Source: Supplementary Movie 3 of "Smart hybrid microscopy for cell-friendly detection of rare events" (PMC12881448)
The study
The authors build a microscope that watches live cells in label-free phase contrast. A neural network scores the images for events of interest, here apparent contacts between mitochondria and spherical organelles, and switches fluorescence on only when the score passes a threshold.

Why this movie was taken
It is one of three example acquisitions with the contact-detecting network, in COS-7 cells (monkey kidney line) transfected with mEmerald-PLIN5, a lipid droplet marker. Left: phase contrast (gray) overlaid with the above-threshold event score (orange), which is network output and not a stain. Right: lipid droplet fluorescence (magenta); the label reads "inactive" when this channel is not being acquired, so a black panel then does not mean absence of marker. In phase contrast the authors identify tubular organelles as mitochondria; spherical ones may be lipid droplets or lysosomes. Widefield, 63x objective, 1 frame per second, clock 0 to 31 s. Scale bar 10 µm.

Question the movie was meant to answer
What do the organelles do at and around the flagged site over time, and which spherical organelles, if any, carry the lipid droplet marker?

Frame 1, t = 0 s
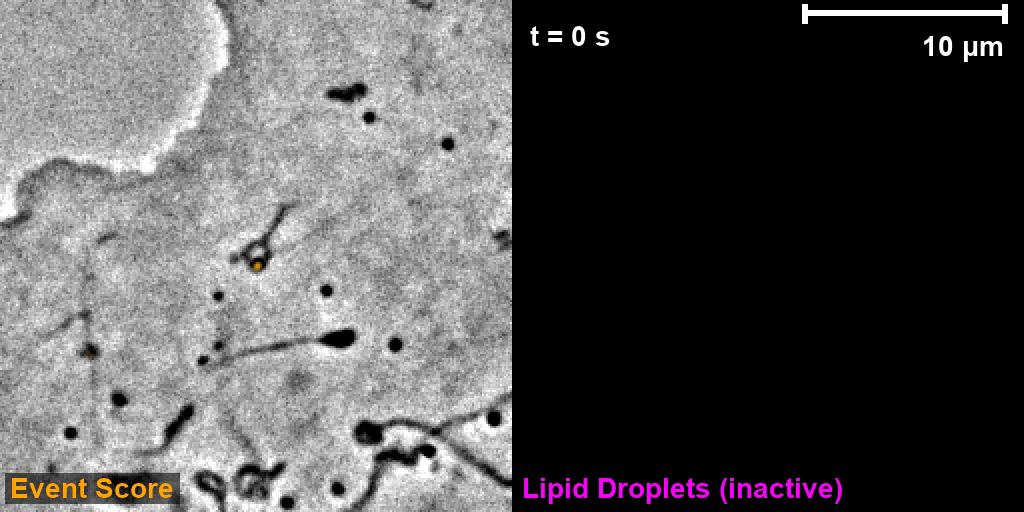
We are looking at the thin outer lamella of a COS-7 cell, whose ruffled edge borders what is probably cell-free glass. Here the organelles lie in nearly one plane, and phase contrast shows them by their refractive index. Mitochondria are the dark tubules: a crowded, looped and branched set lies deeper in the cell, while short, isolated ones reach toward the edge, including one with a swollen head and a long thin tail. Among them sit compact spheres about 0.5 µm across, which could be lipid droplets or lysosomes.

From other work, both organelles touch mitochondria. Droplets store neutral lipid and can pass fatty acids to mitochondria for oxidation, and PLIN5 coats droplets and helps tether them there. Lysosome contacts can influence mitochondrial fission and ion exchange. Motors on microtubules, together with diffusion, bring these partners together, so proximity may be a lasting tether or a brief encounter.

At the start, the network scores a likely contact at the base of a small forked mitochondrion, where a dark, rounded body abuts a ring-like part of the tubule; a sphere on a fainter tubule scores weakly. Most other spheres stand free. PLIN5 is not yet being imaged, so no sphere can be identified, and a curled mitochondrial end could also mimic a contact.

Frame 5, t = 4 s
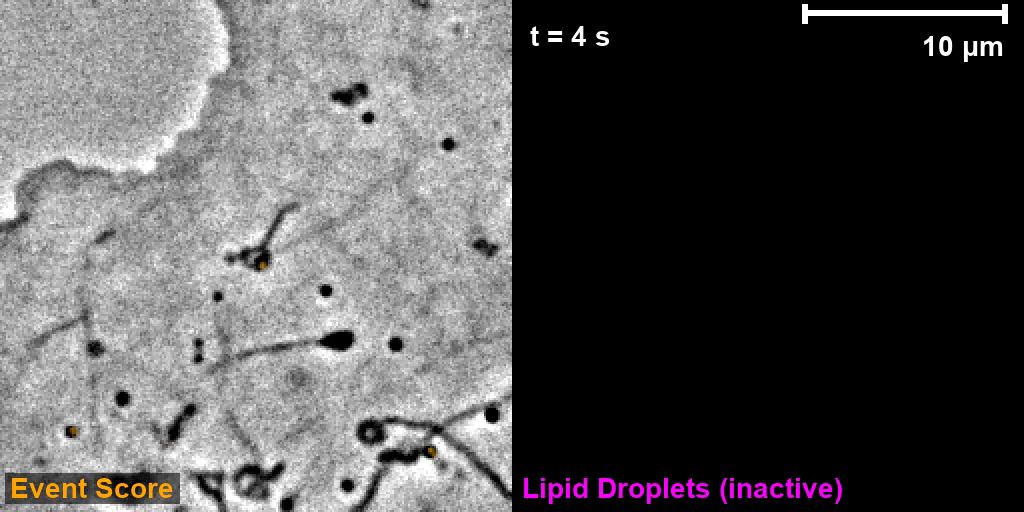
The flagged body at the forked mitochondrion stays against its base through all five seconds and shifts slightly with it, which favours a lasting association over a chance pass. A second site scores from about 1 s, where a rounded body sits at the tip of a beaded mitochondrion in the deeper network. The weak score on the faint tubule disappears although its sphere barely moves, and by 4 s a sphere with no visible mitochondrion beside it scores, so the score alone does not establish contact.

Elsewhere, one of two small spheres near the thin mitochondrial tail travels about 1 µm and the pair lines up clear of the tail, probably by short motor-driven or diffusive steps. The short, thick mitochondrion draws in or folds its thin extension. A compact mitochondrial end deeper in the cell opens into a clear ring, probably a curl changing shape or tilt, showing how a tubule can resemble a sphere. PLIN5 remains unimaged, so droplets and lysosomes cannot be separated.

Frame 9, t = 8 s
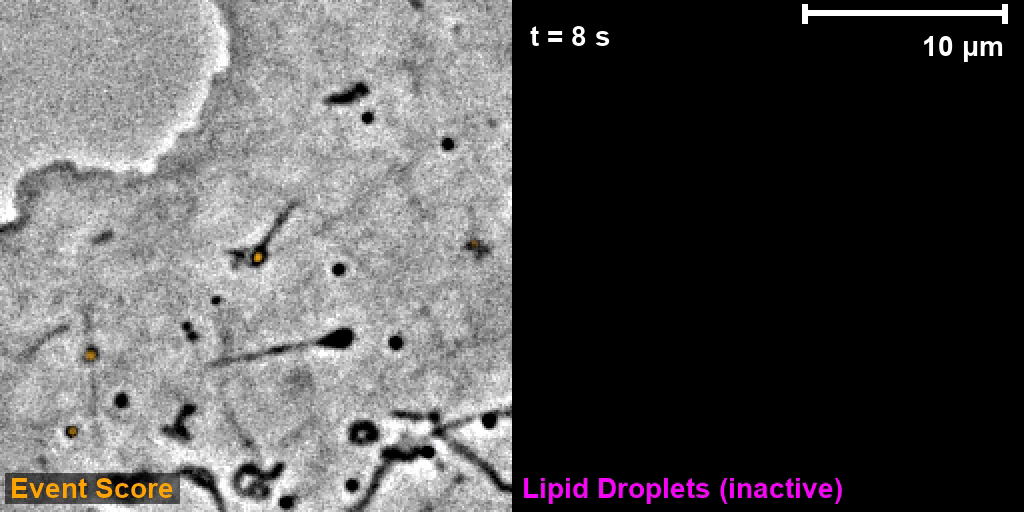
A mitochondrion in the deeper network appears to divide: its ring-shaped end stays joined to its tubule through 6 s, then a clear gap opens at 7 s and widens to nearly 1 µm by 8 s. Fission, probably driven by Drp1 constriction, would fit this abrupt separation, although a thin connecting tether could escape phase contrast. No sphere visibly sits at the break, so nothing here implicates a contact.

At the forked mitochondrion, the rounded body shifts by about 0.3 µm and the open ring beside it closes to a sliver, while the side arm splits into a thin process and a small round body. The score dips, then peaks at 8 s, consistent with a persistent, tightening association, or with the mitochondrion folding on itself. The sphere on the faint tubule scores again at 5, 7 and 8 s, finally second only to the fork, so a second candidate contact now competes with it; the isolated sphere also scores at 5 and 8 s with no visible partner. The body at the beaded mitochondrion's tip stays put although its score vanishes.

A free sphere moves about 1.2 µm by 6 s and then stops, suggesting a motor run. The two small spheres tumble together, so they may be linked. PLIN5 remains unimaged.

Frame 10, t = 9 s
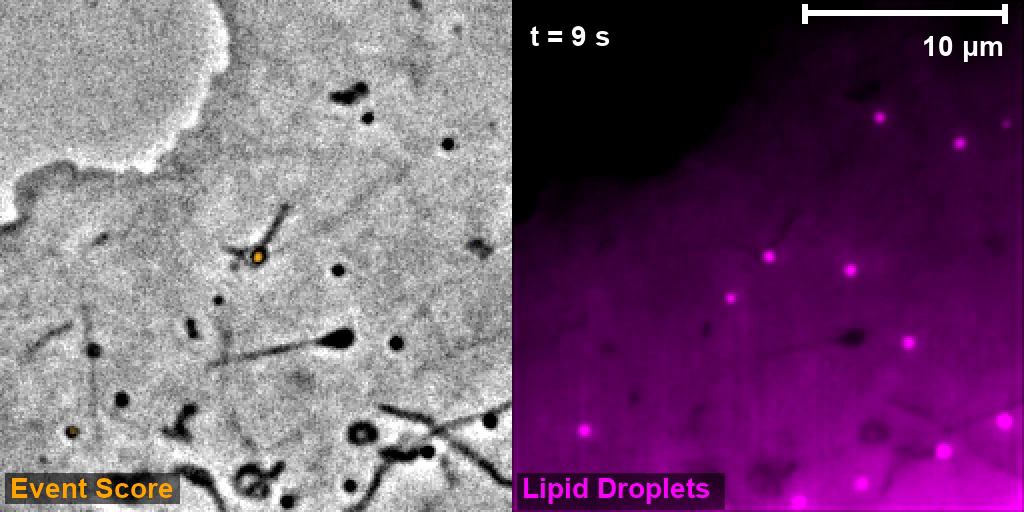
PLIN5 is imaged now, one second after the score at the fork reached its highest value so far, and it identifies the body at the base of the forked mitochondrion as a lipid droplet: a bright PLIN5 spot coincides with it while the mitochondrial arm appears as a faint shadow. This argues against the earlier alternative of a mitochondrion folding on itself and supports a lasting droplet–mitochondrion association, although widefield cannot resolve membrane contact. In other work, expressed PLIN5 itself anchors mitochondria to droplets through its C terminus (PMC8953689), so the marker may strengthen the association it reports. The body at the beaded mitochondrion's tip is also a droplet, as are most of the free spheres, so carrying PLIN5 does not guarantee a mitochondrial partner.

The sphere on the faint tubule, which scored strongly a second ago, another dark sphere nearby and the tumbling pair lack PLIN5 and instead leave dark gaps in the diffuse signal. They could be lysosomes, other vesicles or mitochondrial fragments. The small round body beside the fork shows no PLIN5 spot either. The swollen-headed mitochondrion and the separated ring also exclude PLIN5, as expected of mitochondria.

The diffuse signal is probably unbound cytosolic PLIN5, increasing inward as the cell thickens and absent beyond its edge. One droplet without a visible mitochondrion still scores weakly, so PLIN5 establishes identity, not contact.

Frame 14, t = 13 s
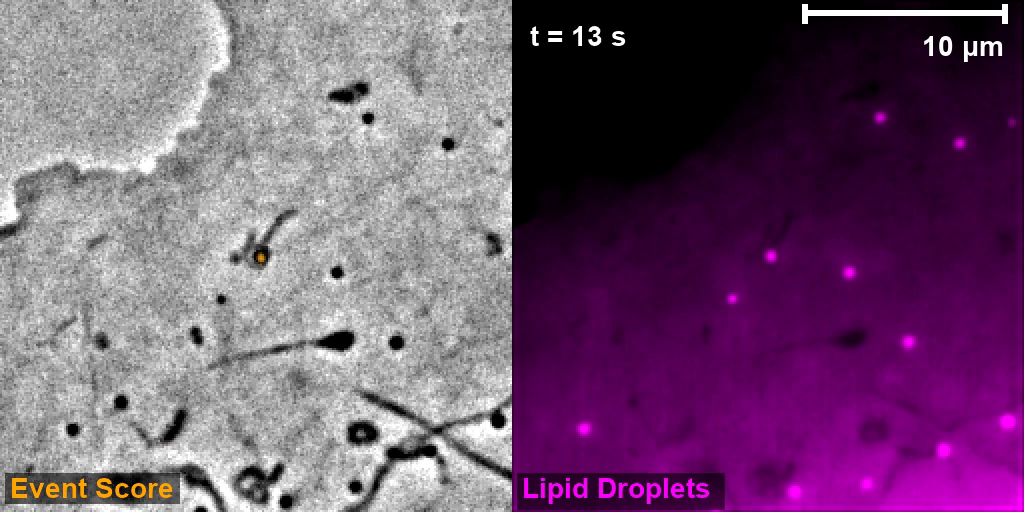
The lipid droplet stays with the forked mitochondrion while that mitochondrion reshapes around it, which strengthens the case for a lasting attachment. The PLIN5 spot remains at the base and scores in every frame, moving only about 0.1 µm, while the long arm draws in by about 0.4 µm at 10–11 s as a thin side arm stretches out. By 12–13 s that side arm has swung upright and the tubule seems to curl partly around the droplet. A tether, possibly PLIN5-based, could hold them, but simple confinement would look similar here. The small PLIN5-negative body hangs clear of the fork at 10–11 s, then touches it again from 12 s, so it behaves like a separate organelle making a brief encounter, unless a thin link escapes detection. The isolated droplet loses its score from 10 s, so its earlier score was probably a false positive.

Deeper in the cell, the tubule freed from the ring straightens and its tip advances roughly 1 µm, mostly by 11 s, as if released from a restraint, with or without motor pulling. The ring has not rejoined, consistent with fission. The PLIN5-negative sphere moves about 0.6 µm and stands beside the faint tubule rather than on it by 13 s, so that scored encounter was transient. The short, thick mitochondrion re-extends its thin tail, and the negative pair keeps tumbling.

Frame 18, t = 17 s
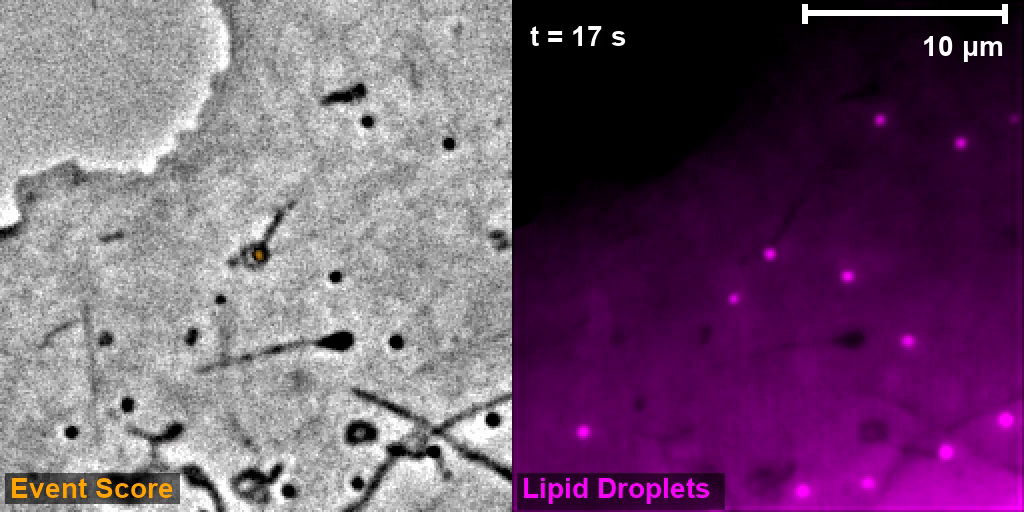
The forked mitochondrion appears to curl further around its lipid droplet. Its upper short arm shrinks to a stub by 15 s and is gone by 16 s, and a thin ring, already partly visible at 14 s, lies around the droplet and to one side of it. PLIN5 stays confined to the droplet, which drifts only about 0.1 µm and scores in every frame, so the ring is probably mitochondrial membrane, though the droplet's phase halo may contribute. Wrapping would enlarge the area available for lipid transfer, but transfer itself is not measured here. The long arm kinks and then straightens without displacing the droplet, consistent with an attachment at the base, and the small PLIN5-negative body still touches the ring's outer side.

A brief encounter occurs deeper in the cell: a PLIN5-positive droplet travels about 0.8 µm to the side arm of a looped mitochondrion, abuts it at 15–16 s, then backs off by about 0.3 µm at 17 s, leaving a clear gap. It never scores, so the network misses some appositions as well as flagging false ones.

The short, thick mitochondrion shortens its thick part and, from about 15 s, shows a second thin branch at its bend, either a motor-pulled tubule or an underlying one coming into view. The swollen-headed mitochondrion extends its tail by about 0.6 µm. Most free droplets barely move.

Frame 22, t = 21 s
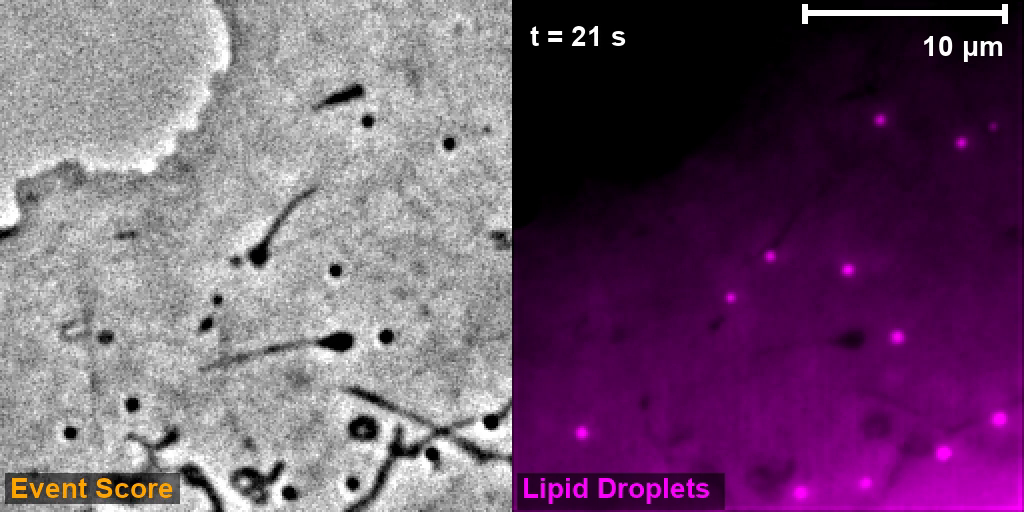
The forked mitochondrion loses its open loop while keeping its lipid droplet. The ring is widest at 18 s, tightens by 19 s, and ends as a compact body under the PLIN5 spot at 21 s. The long arm meanwhile extends about 1.3 µm, so a motor may be drawing loop membrane into it. This weakens the idea of stable wrapping but still fits anchoring at the base. The score vanishes at 21 s although the droplet moves only about 0.1 µm, probably because phase contrast no longer separates the two organelles. The small PLIN5-negative body parts from the fork again at 18 s, its second separation, which favours a repeated touch over a shed arm.

Deeper in the cell, another long association loosens: the droplet that had sat at the beaded mitochondrion's tip since 0 s loses its dark bridge at 20–21 s as the tip swings away and a small gap opens. So one droplet is let go while the fork keeps its own. A third droplet, at times already beside its tubule, presses against it again at 20–21 s as the tubule bends. None of this scores. The droplet near the swollen-headed mitochondrion moves about 0.6 µm toward it but stops more than 1 µm short. A faint, small droplet jumps about 0.7 µm between 18 and 19 s, as in a motor run. The PLIN5-negative pair tumbles about 0.8 µm toward a droplet without touching it.

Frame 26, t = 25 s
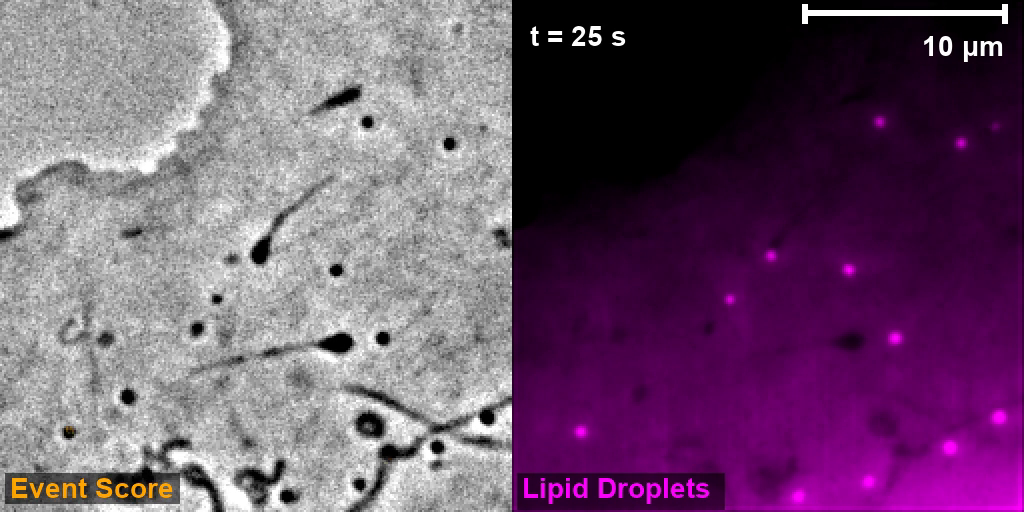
The forked mitochondrion keeps drawing itself out away from its lipid droplet, whose PLIN5 spot moves less than about 0.1 µm. The long arm advances by roughly 0.7 µm, kinking from 23 s, and the compact body at its base becomes a teardrop tapering into the arm. This fits membrane being pulled, probably by a motor, against an anchored base, though droplet and mitochondrion still merge in phase contrast. The small PLIN5-negative body stays apart.

Deeper in the cell, the beaded mitochondrion and its former droplet finish separating: the droplet shifts about 0.4 µm, and by 24 s a clear gap lies between them, ending an apposition of some 20 s. A fainter PLIN5-negative body remains beside the droplet, so it may keep another partner. The mitochondrion's upright arm collapses within about 2 s into a rounded bead lacking PLIN5, another mitochondrial shape that resembles a droplet. The separated ring nears it at 23 s, looks oval as if tilted, then opens again without rejoining. The third droplet stays against its tubule.

The PLIN5-negative pair moves away from its neighbouring droplet and now looks like one sphere, through fusion or overlap. An isolated PLIN5-positive droplet scores at 25 s without a visible mitochondrion, probably another false positive.

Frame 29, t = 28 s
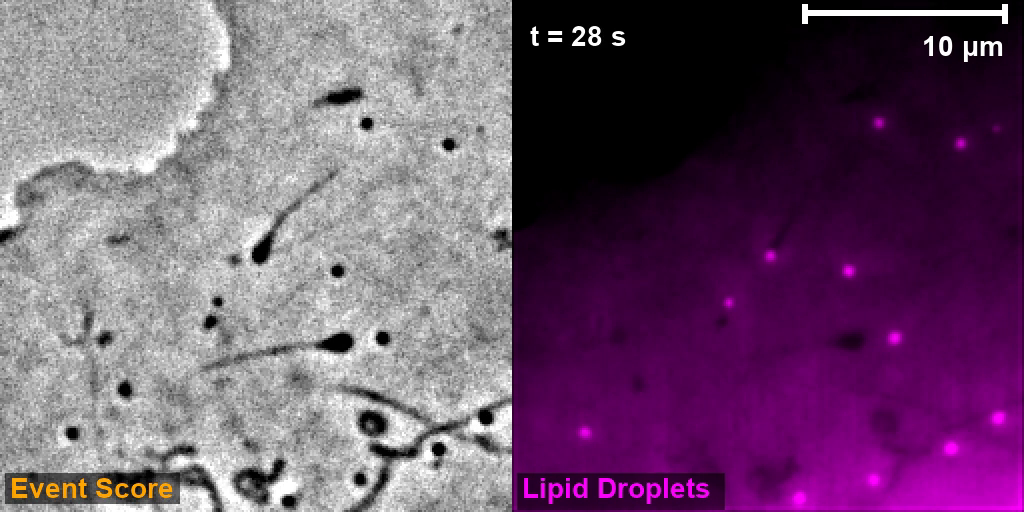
The beaded mitochondrion's rounded end stretches back into a tubule about 1 µm long at 27–28 s, confirming that the earlier "bead" was a reversible change of mitochondrial shape. It scored weakly at 26 s while lacking PLIN5, so the network can mistake a curled end for a contact. Its other end, which lost its droplet, now looks continuous with the neighbouring tubule, by fusion or by overlap. The neighbouring ring still does not rejoin.

The PLIN5-negative pair has not clearly fused: it looks two-lobed at 26 s, favouring overlap of linked bodies. It moves about 0.7 µm toward the small droplet, scoring at 27 s without a visible mitochondrion beside it. It stops roughly 1 µm from the droplet, centre to centre, so this is approach without visible contact.

At the forked mitochondrion, the droplet keeps its place at the base while the arm smooths its kink and advances only about 0.4 µm, suggesting that pulling has slowed. The site stays unscored, although the association looks unchanged. The swollen-headed mitochondrion's tail shortens by roughly 0.7 µm, perhaps by losing its hold on a motor, and the small loop on the faint tubule opens.

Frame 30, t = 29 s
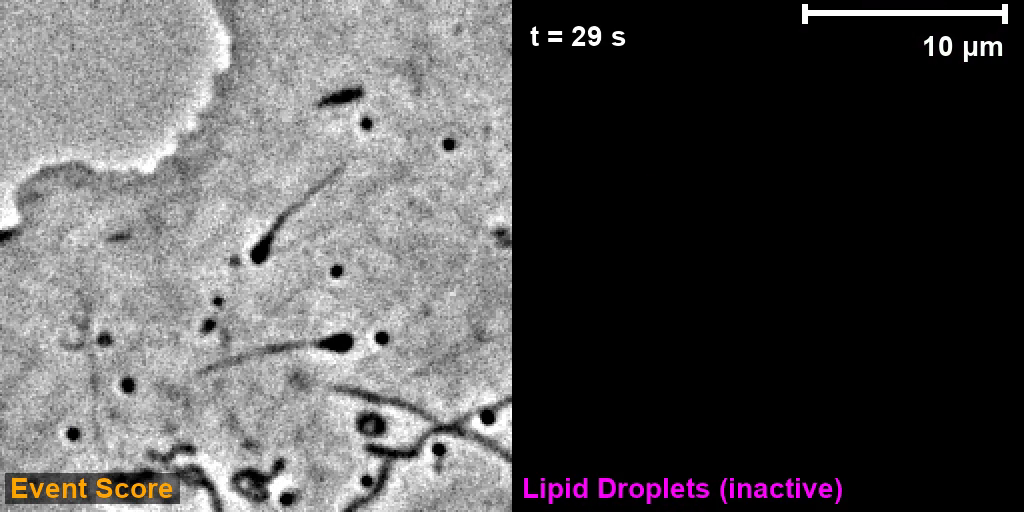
The forked mitochondrion keeps its rounded base in place while its thin arm reaches about 0.4 µm further outward, consistent with continued pulling against an anchored end, though the arm's tip is faint. PLIN5 imaging has stopped and no site scores, so the dark channel is not marker loss; the droplet at this base is now inferred from its position one second earlier. The absent score again does not mean that the pair has separated.

Deeper in the cell, a droplet identified by PLIN5 at 28 s shifts about 0.35 µm toward the neighbouring mitochondrial tubule but remains visibly separate, a step small enough for diffusion or cytoplasmic flow. The PLIN5-negative pair backs away from the small droplet by about 0.2 µm, so their approach has not become a contact. An isolated PLIN5-negative sphere moves about 0.25 µm, while most other droplets barely move. The separated mitochondrial ring remains apart from its former tubule.

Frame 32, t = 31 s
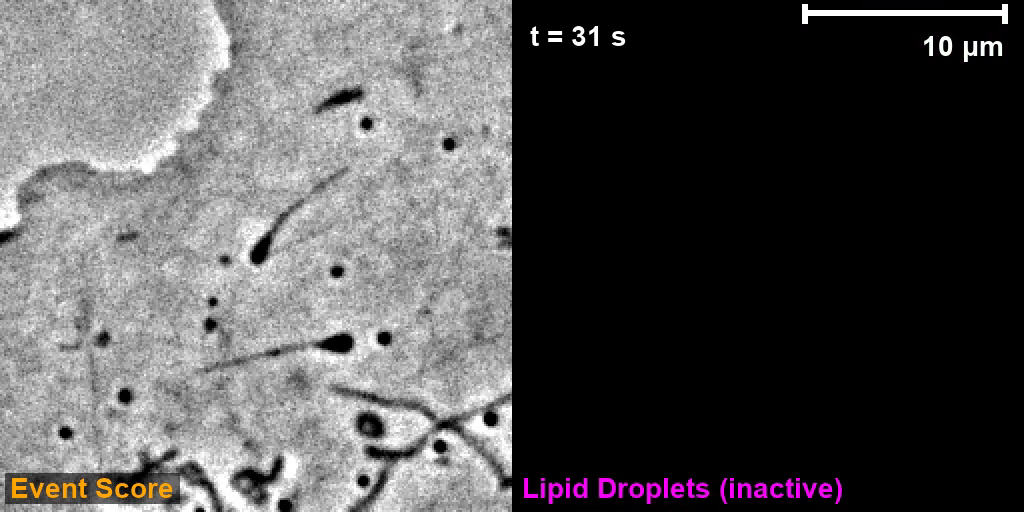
The small PLIN5-negative body moves about 0.5 µm farther from the base of the forked mitochondrion, nearly all after 30 s, while that base stays put. Having touched and left this mitochondrion before, it now moves independently, which fits a separate organelle or fragment better than a part still attached, though its origin is uncertain. The mitochondrion's thin arm straightens into a smoother arc and its faint tip gains perhaps 0.1–0.3 µm, so any pulling is now slow. PLIN5 remains unimaged and nothing scores, so the droplet at this base is only inferred to be still there.

Deeper in the cell, a looped mitochondrion tightens its loop and lifts a side arm upright, while the separated ring stays clear of its former tubule. Two isolated spheres near the faint tubule drift about 0.35 and 0.5 µm without reaching a visible mitochondrion, and the PLIN5-negative pair and small droplet remain apart.

Overall, one droplet stays with the flagged mitochondrion through the PLIN5 imaging, another is let go after about 20 s, a third lingers beside its tubule, and a fourth touches for only about 2 s. Appositions in this cell thus differ widely in duration, but the movie shows neither molecular tethering nor lipid transfer.

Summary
In the thin edge of this COS-7 cell, mitochondria bend, curl and extend among lipid droplets and other spherical organelles. Motors and diffusion probably drive this motion, and close apposition between mitochondria and droplets could support lipid exchange. One rounded body sits at the base of a small forked mitochondrion from 0 s. PLIN5 imaging (9–28 s) identifies it as a droplet, which then drifts only about 0.1–0.2 µm between intervals. Around it the mitochondrion reshapes: side arms fold, a loop surrounds or flanks the droplet (14–18 s), the loop collapses (19–21 s), and the long arm extends by roughly 2–3 µm. By 28 s the fork has become a tadpole shape with the droplet at its thick end. Pulling on a mitochondrion anchored at its base would explain this; in other COS-7 cells, kinesin KIF5B pulls out such thin mitochondrial tubules (PMC7478960). Other droplets behave differently: one sits at a beaded mitochondrion's tip until 19 s and is let go at 20–24 s, one touches a looped mitochondrion only at 15–16 s, and most stay free. Deeper in the cell, a ring separates from its tubule at 7–8 s and stays apart, and the freed tubule straightens, while another mitochondrial end rounds up and re-extends (by 28 s).

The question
The movie answers partly. At the flagged site, droplet and mitochondrion stay together while the mitochondrion changes shape (0, 9, 17 and 28 s). After 28 s the droplet's presence is only inferred. PLIN5 marks the flagged body, the body at the beaded mitochondrion's tip and most free spheres (9–28 s). The sphere on the faint tubule, another sphere nearby, the tumbling pair and the small body beside the fork are PLIN5-negative. They could be lysosomes, but nothing here identifies them. The faint-tubule sphere scored at 5, 7 and 8 s, second only to the fork at 8 s, and had left its tubule by 13 s, so a non-droplet encounter was also flagged. The score is imperfect both ways: it fell on isolated spheres and a curled mitochondrial end, but missed the 15–16 s droplet encounter and disappeared at the main site from 21 s although the association looked unchanged. Widefield resolution cannot prove membrane contact, tethering or lipid transfer. Expressed PLIN5 can itself anchor mitochondria to droplets (PMC8953689), so the marker may prolong associations, although many PLIN5 droplets here have no mitochondrial partner.

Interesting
1. Two droplets touch mitochondria from the start, yet the fork keeps its droplet while the beaded mitochondrion lets its droplet go at 20–24 s. Both carry PLIN5, so the marker alone does not fix the duration; pulling direction or tether number may. I am fairly sure of the different outcomes, unsure of the cause. Super-resolution imaging with a mitochondrial outer-membrane label, comparing wild-type with tether-deficient PLIN5, would test it. A small PLIN5-negative body also leaves the fork at 9–11 s, touches it again at 12–17 s and parts from 18 s, so it is probably a separate organelle or fragment rather than a newly shed arm.

2. The ring separates at 7–8 s with no visible sphere at the break, and does not rejoin by 31 s. This is probably fission without a droplet or lysosome; in other work the ER marked every division but lysosomes only 43 of 73 (PMC8429648). I am fairly sure of the gap, less of true division. Imaging Drp1, ER and matrix continuity would test it.

3. Two PLIN5-negative bodies tumble and travel together, approaching a droplet without visible contact. They may be linked vesicles or a constricted mitochondrial fragment. I am fairly sure they move together but unsure of their identity. LAMP1, endosomal and mitochondrial markers, plus nocodazole to remove microtubules, would help.

